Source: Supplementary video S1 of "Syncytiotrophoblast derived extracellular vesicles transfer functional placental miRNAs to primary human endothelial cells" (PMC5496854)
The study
The authors collect extracellular vesicles (STBEVs) from perfused human placentas of normal and preeclamptic pregnancies, add them to cultured primary human coronary artery endothelial cells, and study how the cells and vesicles interact.

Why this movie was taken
It is the live confocal part of the vesicle work. Vesicle membranes were labelled with the dye PKH67 and added at 10–20 µg/ml to subconfluent cells in serum-free medium. The methods give a 1 h incubation, then extensive washing with 1 M NaCl and serum-free medium to remove surface-bound vesicles, then imaging. The movie's colours are not explained; blue is most likely the nuclear stain and magenta the PKH label, both pseudocoloured. Single panel, 20 frames. The methods state series of about 10 min with a 10 s cycle, but it is unsure whether this file follows that. No clock or scale bar is visible. Whether the vesicles are normal or preeclamptic is not stated. The paper notes bleaching during live imaging.

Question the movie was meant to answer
Where is the vesicle label relative to the cells and their nuclei, and does its position change over time?

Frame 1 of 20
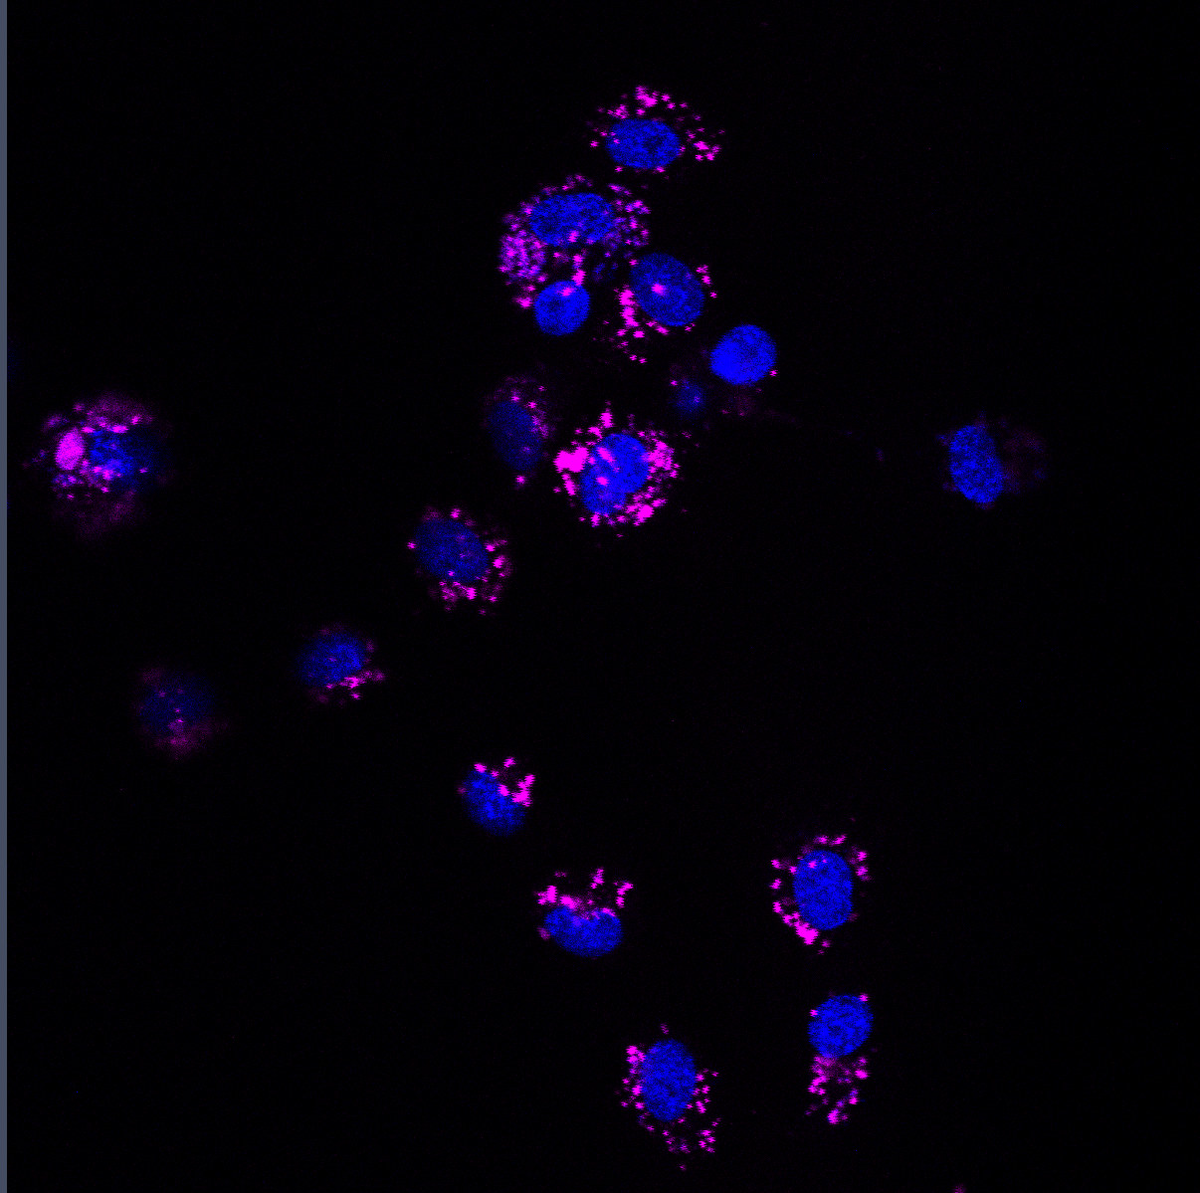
Coronary artery endothelial cells line the heart's arteries and sample the blood by endocytosis. In pregnancy, the placental syncytiotrophoblast sheds membrane vesicles (STBEVs) into maternal blood, where endothelium can take them up. In other cells, internalised vesicles usually enter endosomes that dynein carries along microtubules toward the nucleus, where they mature and fuse with lysosomes; some cargo may escape or be recycled. The experiment asks where PKH67-labelled vesicle membrane goes, and whether it moves relative to the nucleus.

Uptake has probably already happened by this frame: PKH67 sits in discrete puncta around most nuclei, while the spaces between cells are nearly empty, as expected after the salt wash. Several cells gather puncta on one side of the nucleus, which fits an endosome–lysosome pool near the microtubule-organising centre, and larger clumps may be clustered or fused compartments. Loading is uneven: one cell in the central group is packed, while a few nuclei have almost no label nearby, so cells probably differ in uptake or in focal depth.

Some puncta overlap nuclei, but in one optical view they could lie above or below them. Without a plasma membrane marker, internalisation is inferred, and PKH67 reports dye-bearing membrane, including possible dye aggregates or transferred dye, rather than vesicle cargo.

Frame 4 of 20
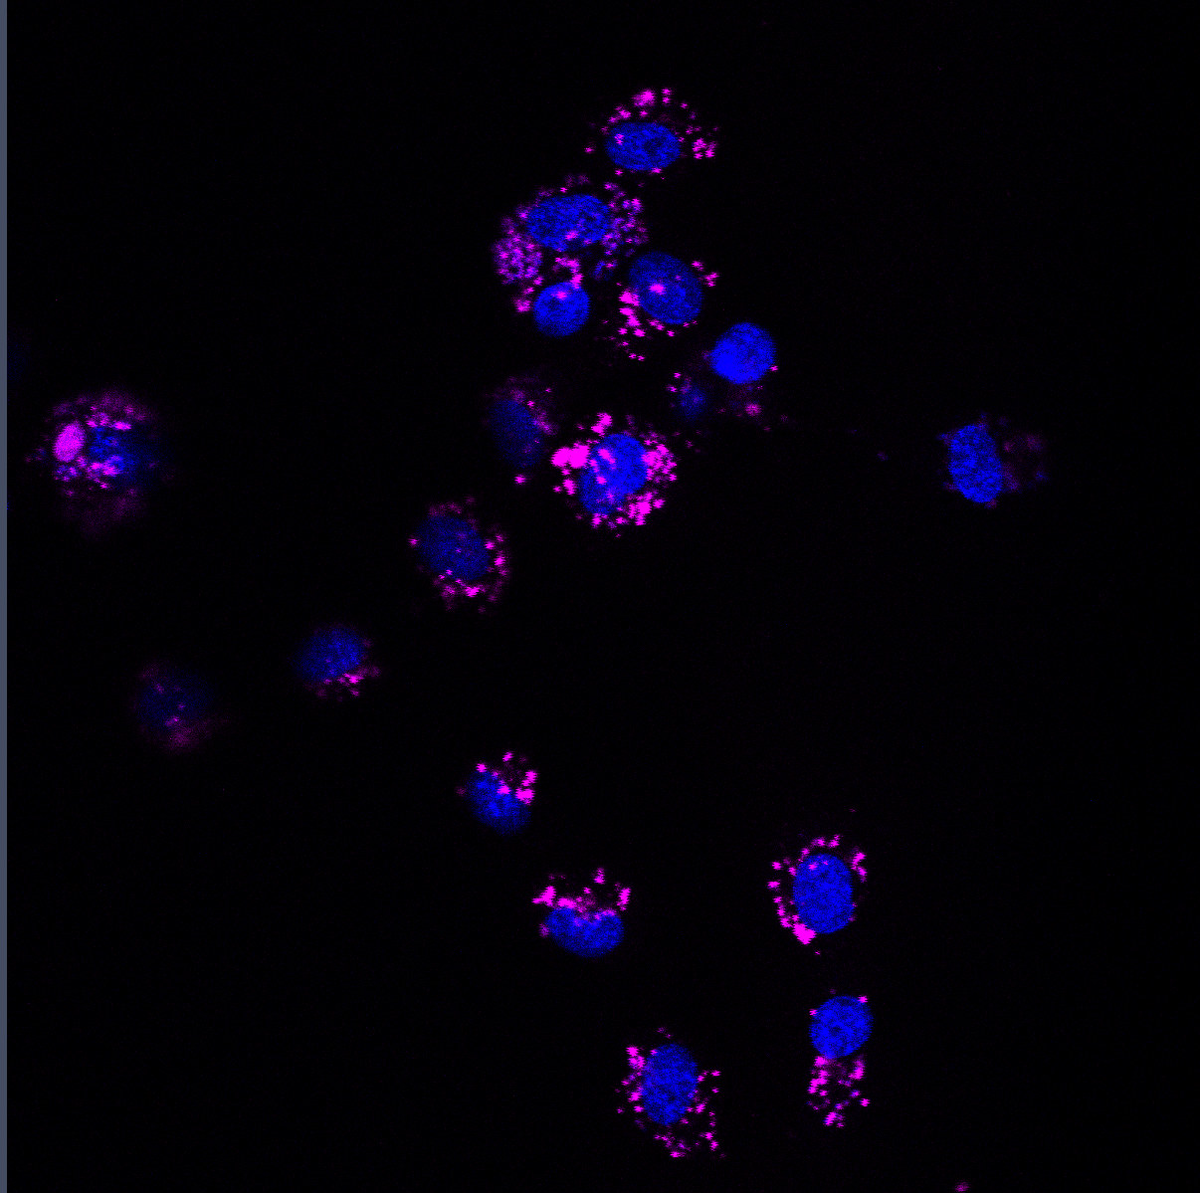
The endothelial cells keep the PKH67-labelled membrane in a stable perinuclear pool, with only local rearrangement. Most cells hold their clusters on the same side of the nucleus, and the large clump beside the heavily loaded nucleus persists, while smaller puncta around it and in the lower cells change spacing by much less than a nuclear width. That suits late endosomes or lysosomes already gathered near the nucleus, probably making short, back-and-forth motor-driven moves or jostling in the cytoplasm. No net inward or outward flow is visible, though fast runs between frames would be missed.

Beside the sparsely labelled rounded nucleus, and around the small dim nucleus next to it, PKH67 puncta become progressively clearer. Transport could bring them there, but membrane entering the focal plane is as likely, because two cells lower in the chain fade slightly in the label. Puncta overlapping nuclei mostly stay put, so nuclear entry remains unproven.

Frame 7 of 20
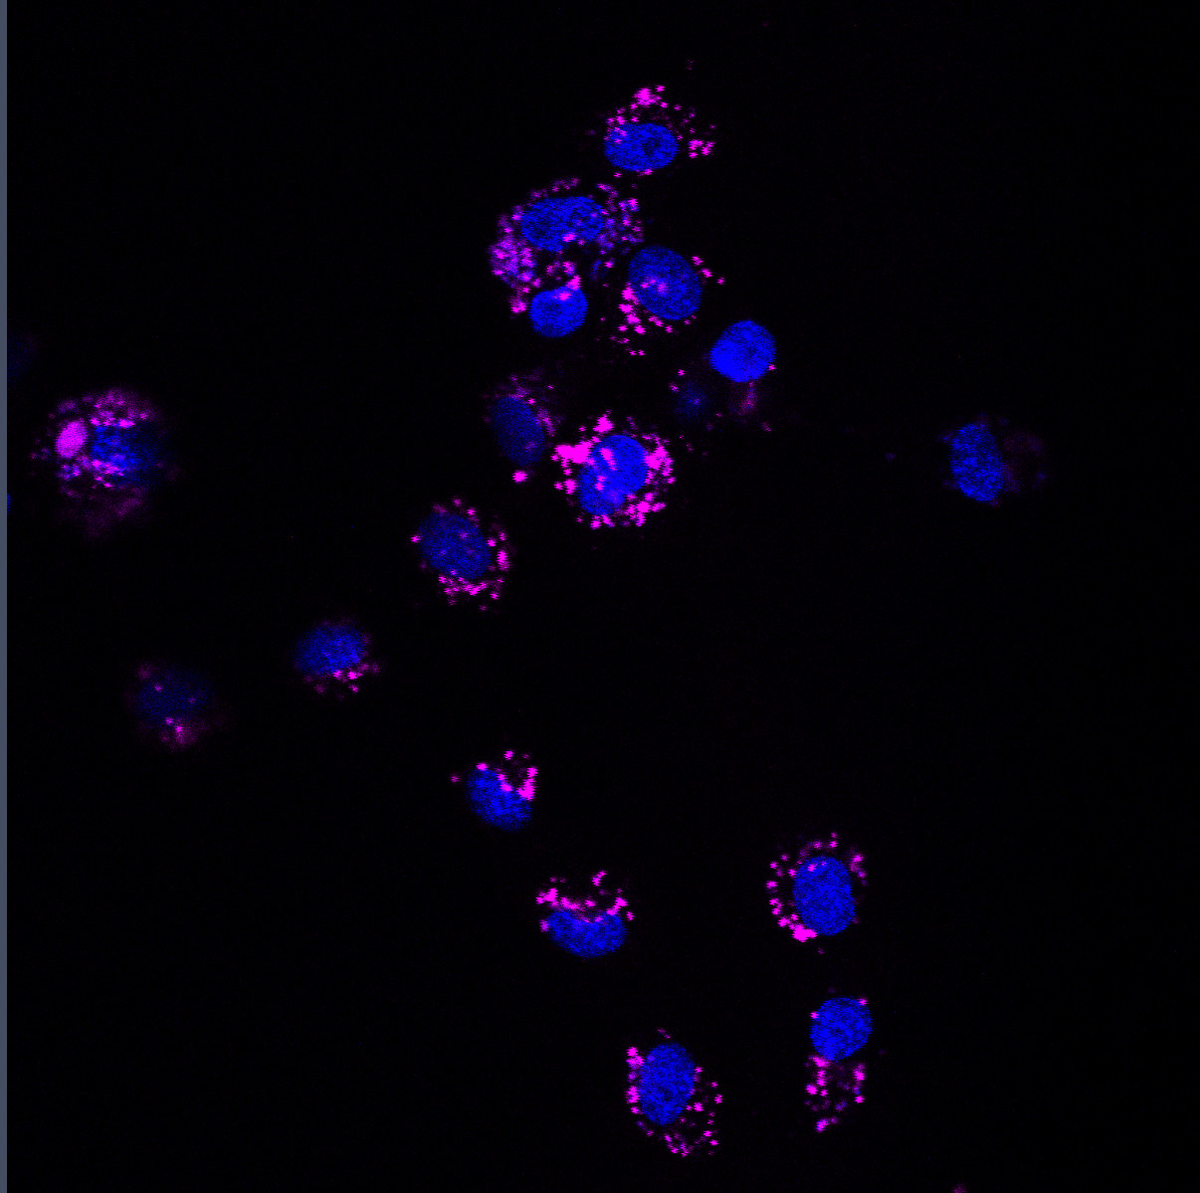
The endothelial cells still hold their PKH67-labelled pools beside the nucleus, and no cell shows net flow of label inward or outward. The clearest local gain is in the dim cell next to the heavily loaded one: a single spot at the end of its nucleus more than doubles in area without changing place. Its nucleus dims and then brightens meanwhile, so field-wide focus does not explain this simply; late endosomes or lysosomes may be gathering there, or one large compartment may be entering the plane. The heavily loaded cell's clump changes outline without dispersing.

The puncta that had sharpened beside the sparsely labelled round nucleus and its small dim neighbour now fade to a haze, and the cluster trailing the lowest right nucleus thins, while the topmost cell's puncta and the dim cell at the far end of the chain become clearer. Nearly all nuclei brighten at the same time. These opposite, reversible changes weaken delivery by transport and favour cells at different heights passing in and out of focus; general bleaching does not explain them. Spots overlapping the nuclei largely persist without filling them, so nuclear entry remains unproven.

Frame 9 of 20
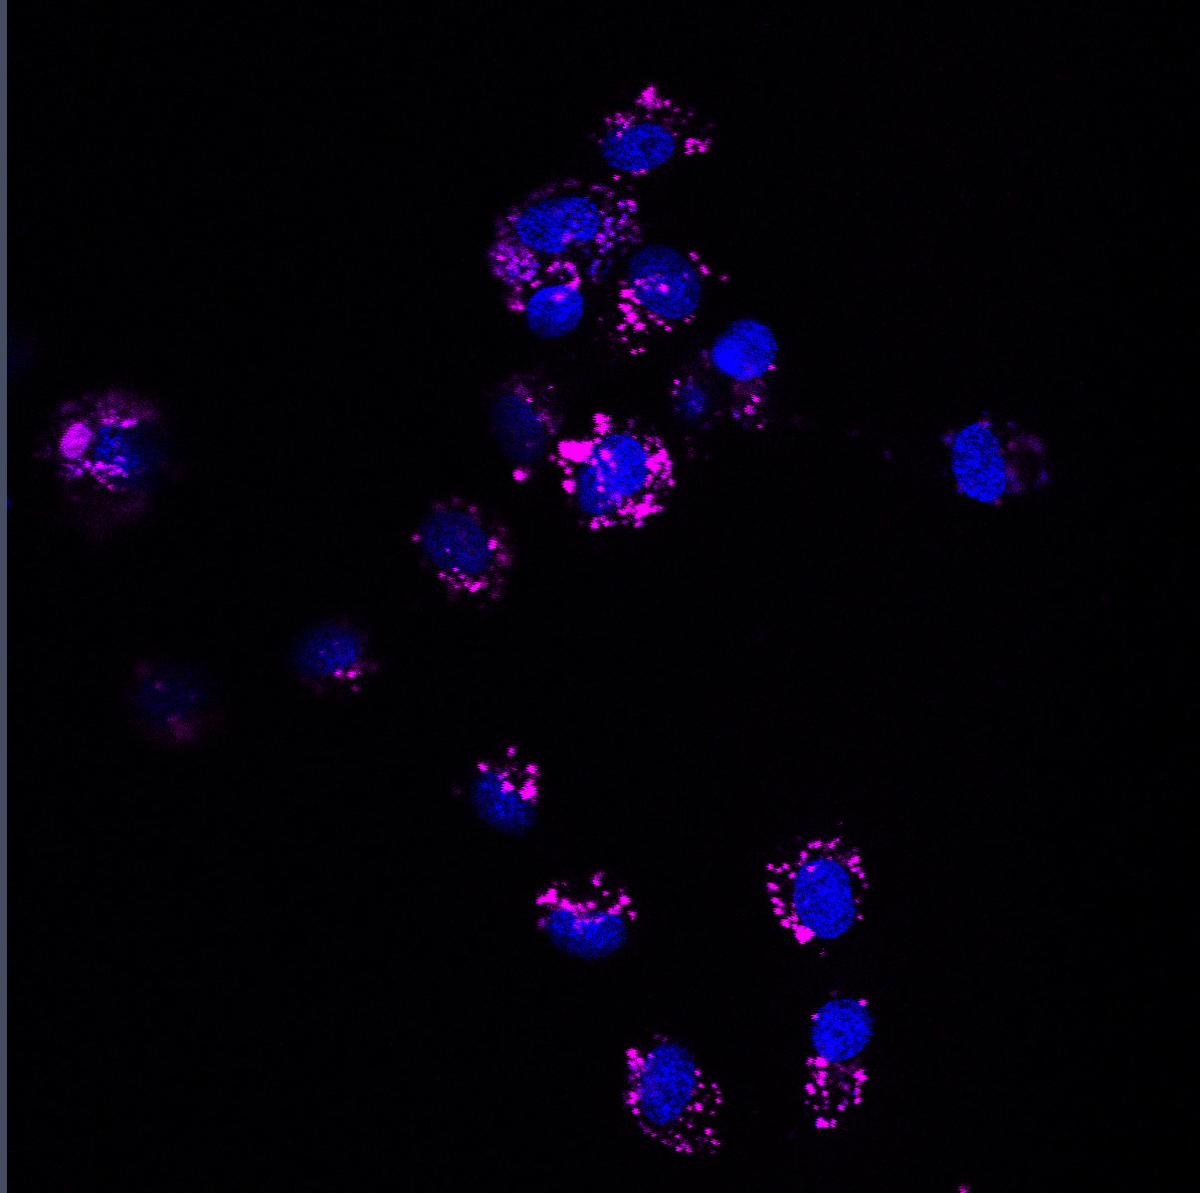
The endothelial cells keep their PKH67-labelled membrane parked beside the nucleus, and what changes most is which part of each pool lies in focus. Puncta sharpen again beside the sparsely labelled round nucleus and its small neighbour, and the haze beside the isolated nucleus farthest from the chain resolves into distinct spots, while the dim cells at the chain's opposite end blur. The nuclear stain changes with the label: the small nucleus becomes clearer as the chain-end nuclei dim. Transport of vesicles would not alter the nuclei, so focal drift or slight cell movement fits better than delivery, loss or degradation.

Real motion stays local. In the upper group, the puncta against the small round nucleus, already hook-shaped at frame 4 and gapped at frame 7, close into a nearly continuous curved row, perhaps endosomes or lysosomes shuffling around it or lining a larger compartment. The enlarged spot in the dim cell beside the heavily loaded one keeps its new size, and the heavily loaded cell's big clump persists without dispersing. Spots over nuclei remain discrete, which still does not show nuclear entry.

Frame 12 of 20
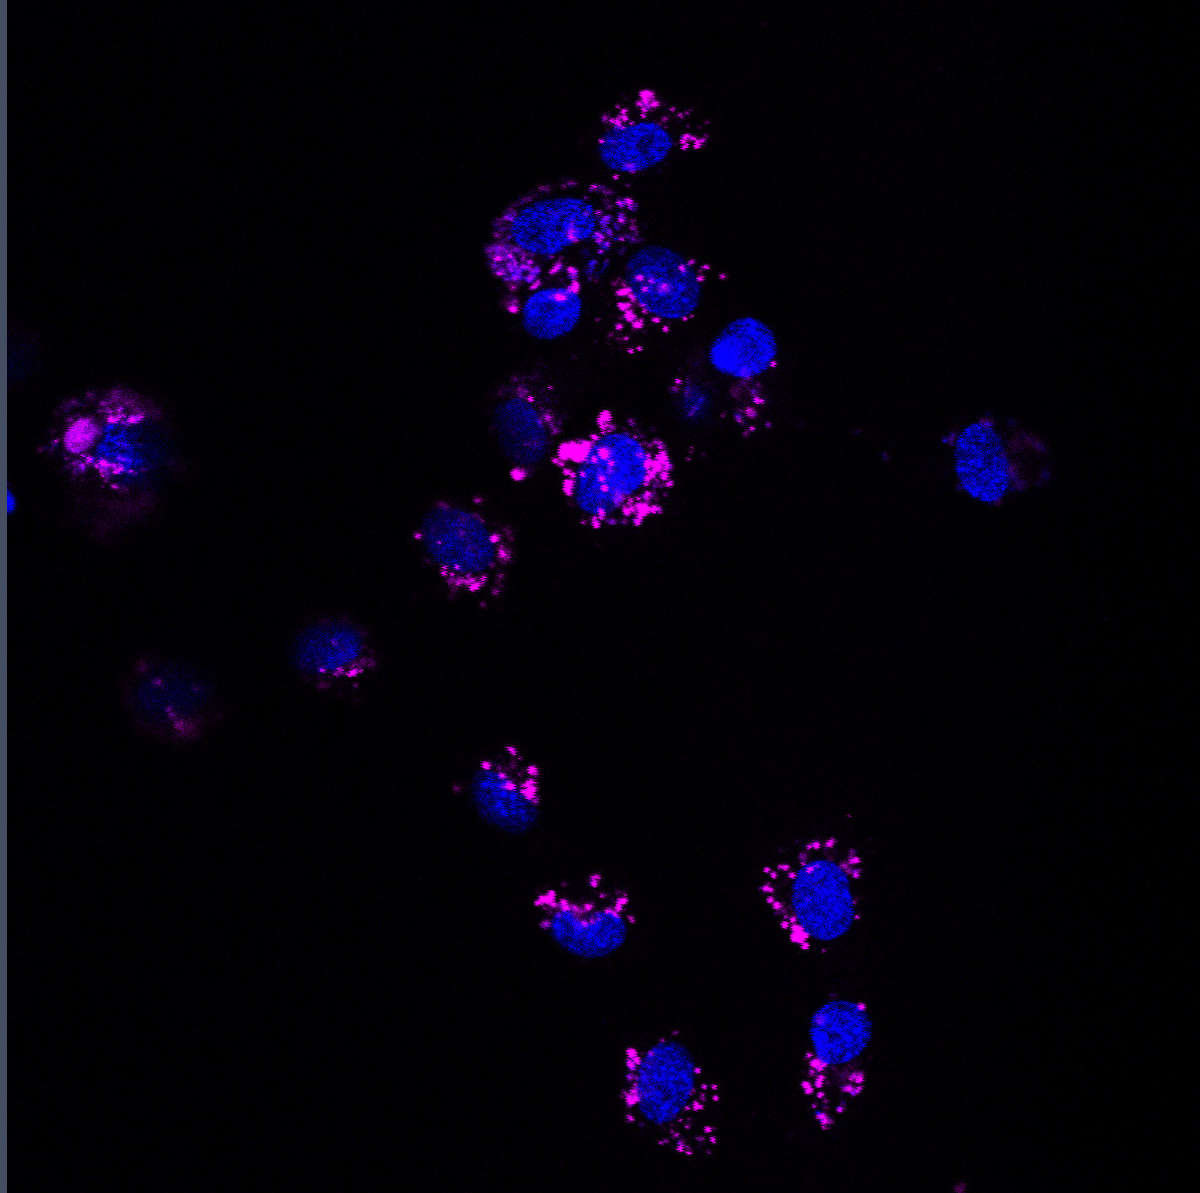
The endothelial cells keep their PKH67-labelled pools beside the nucleus, and the compartments within them continue to rearrange without net travel. The curved row against the small round nucleus in the upper group opens at its crest: the limb touching the nucleus persists, while the spots of the other arm draw apart from it. Neighbouring endosomes or lysosomes jostling would do this more readily than a closed rim around one large compartment, though part of the row is lasting. Just above, the large nucleus is gliding slowly, and a spot that had lain at its lower edge now sits within its outline. Relative shift of nucleus and vesicle is enough to explain that, so the spot could lie over or under the nucleus.

In one lower cell, the nucleus is dented on the side facing its PKH67 cluster, as it has been since the first frame, and the cluster fills the hollow. In other cells, the centrosome, Golgi and lysosomes often crowd into such a hollow, so this may be the same organelle-rich site, though none is marked here.

The chain-end cell's spots sharpen while those beside the far isolated nucleus blur again, which still fits focal drift. The heavily loaded cell keeps its clump, giving no sign of dispersal.

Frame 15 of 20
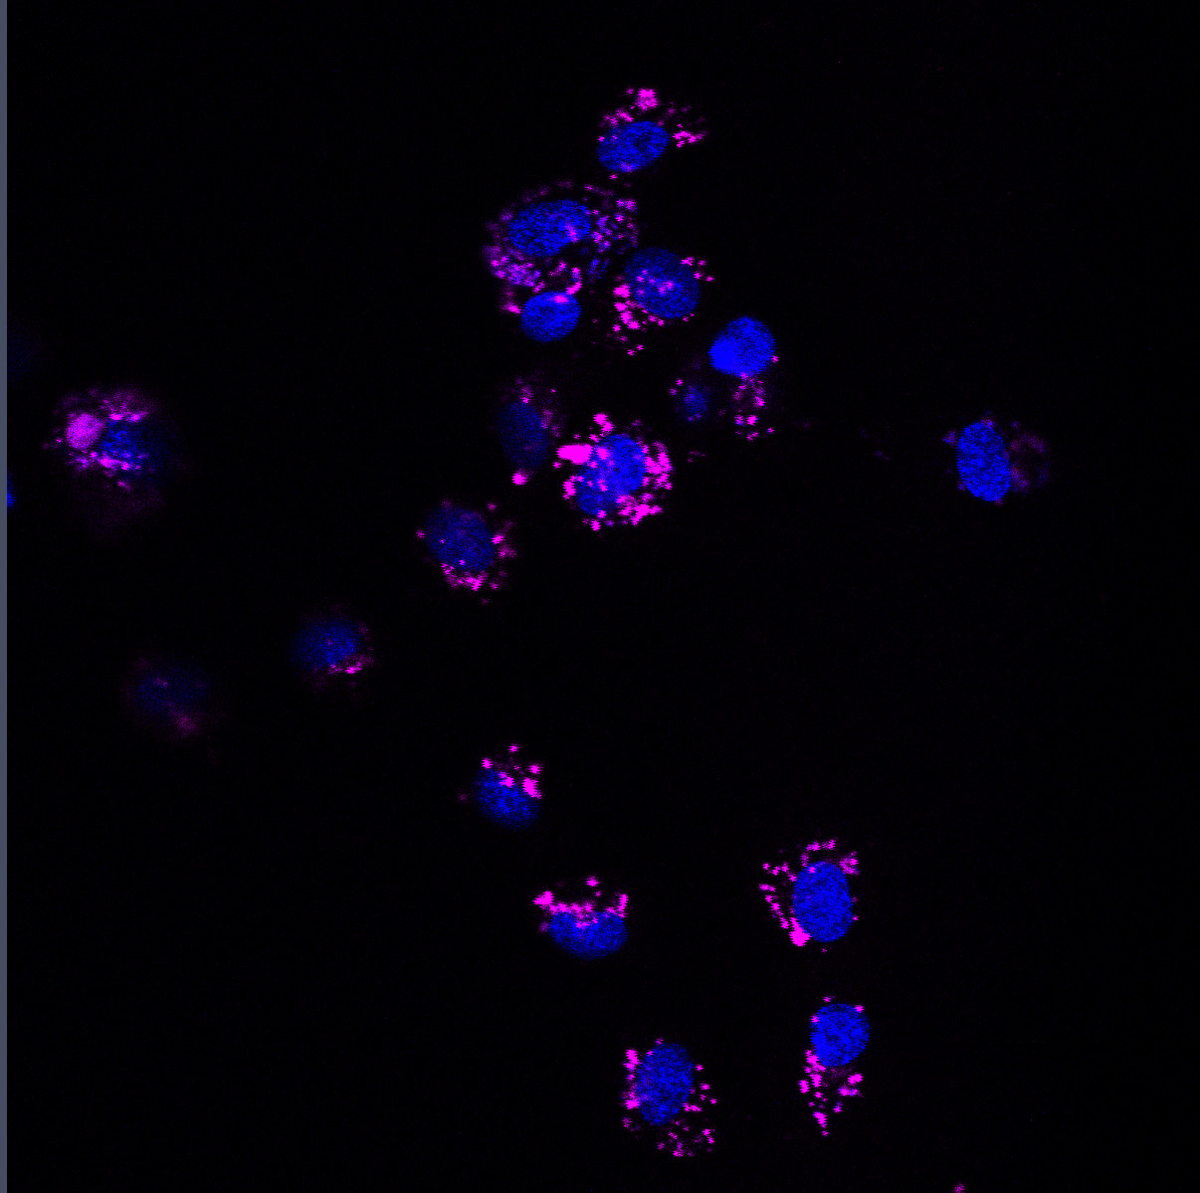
The endothelial cells still hold their PKH67-labelled membrane beside the nucleus, and over this interval its compartments only regroup locally. The topmost cell is slowly reshaping: its nucleus has turned by roughly 20–25° since the first frames, and its side cluster changes from a compact group to a short streak. The heavily loaded cell's clump keeps its place with a smoother outline. Cell creeping, plus short motor-driven moves among crowded late endosomes or lysosomes, could do this.

Two cells at the chain's end lose label and nuclear brightness together, so changing focus still explains their fading better than degradation. Beneath the sparsely labelled round nucleus, however, spots sharpen and the pool's PKH67 signal rises by about a third, more than in the other cells that brighten when the chain dims. That pool is probably also coming into the plane on its own, though delivery is not excluded. The dented nucleus keeps its hollow, with puncta overlapping the edge, so the hollow is a lasting feature of that cell.

A labelled particle appears briefly in the cell-free space, shifts place and is gone. It is probably an unbound vesicle or dye aggregate drifting in the medium, and nothing shows a cell releasing or capturing it.

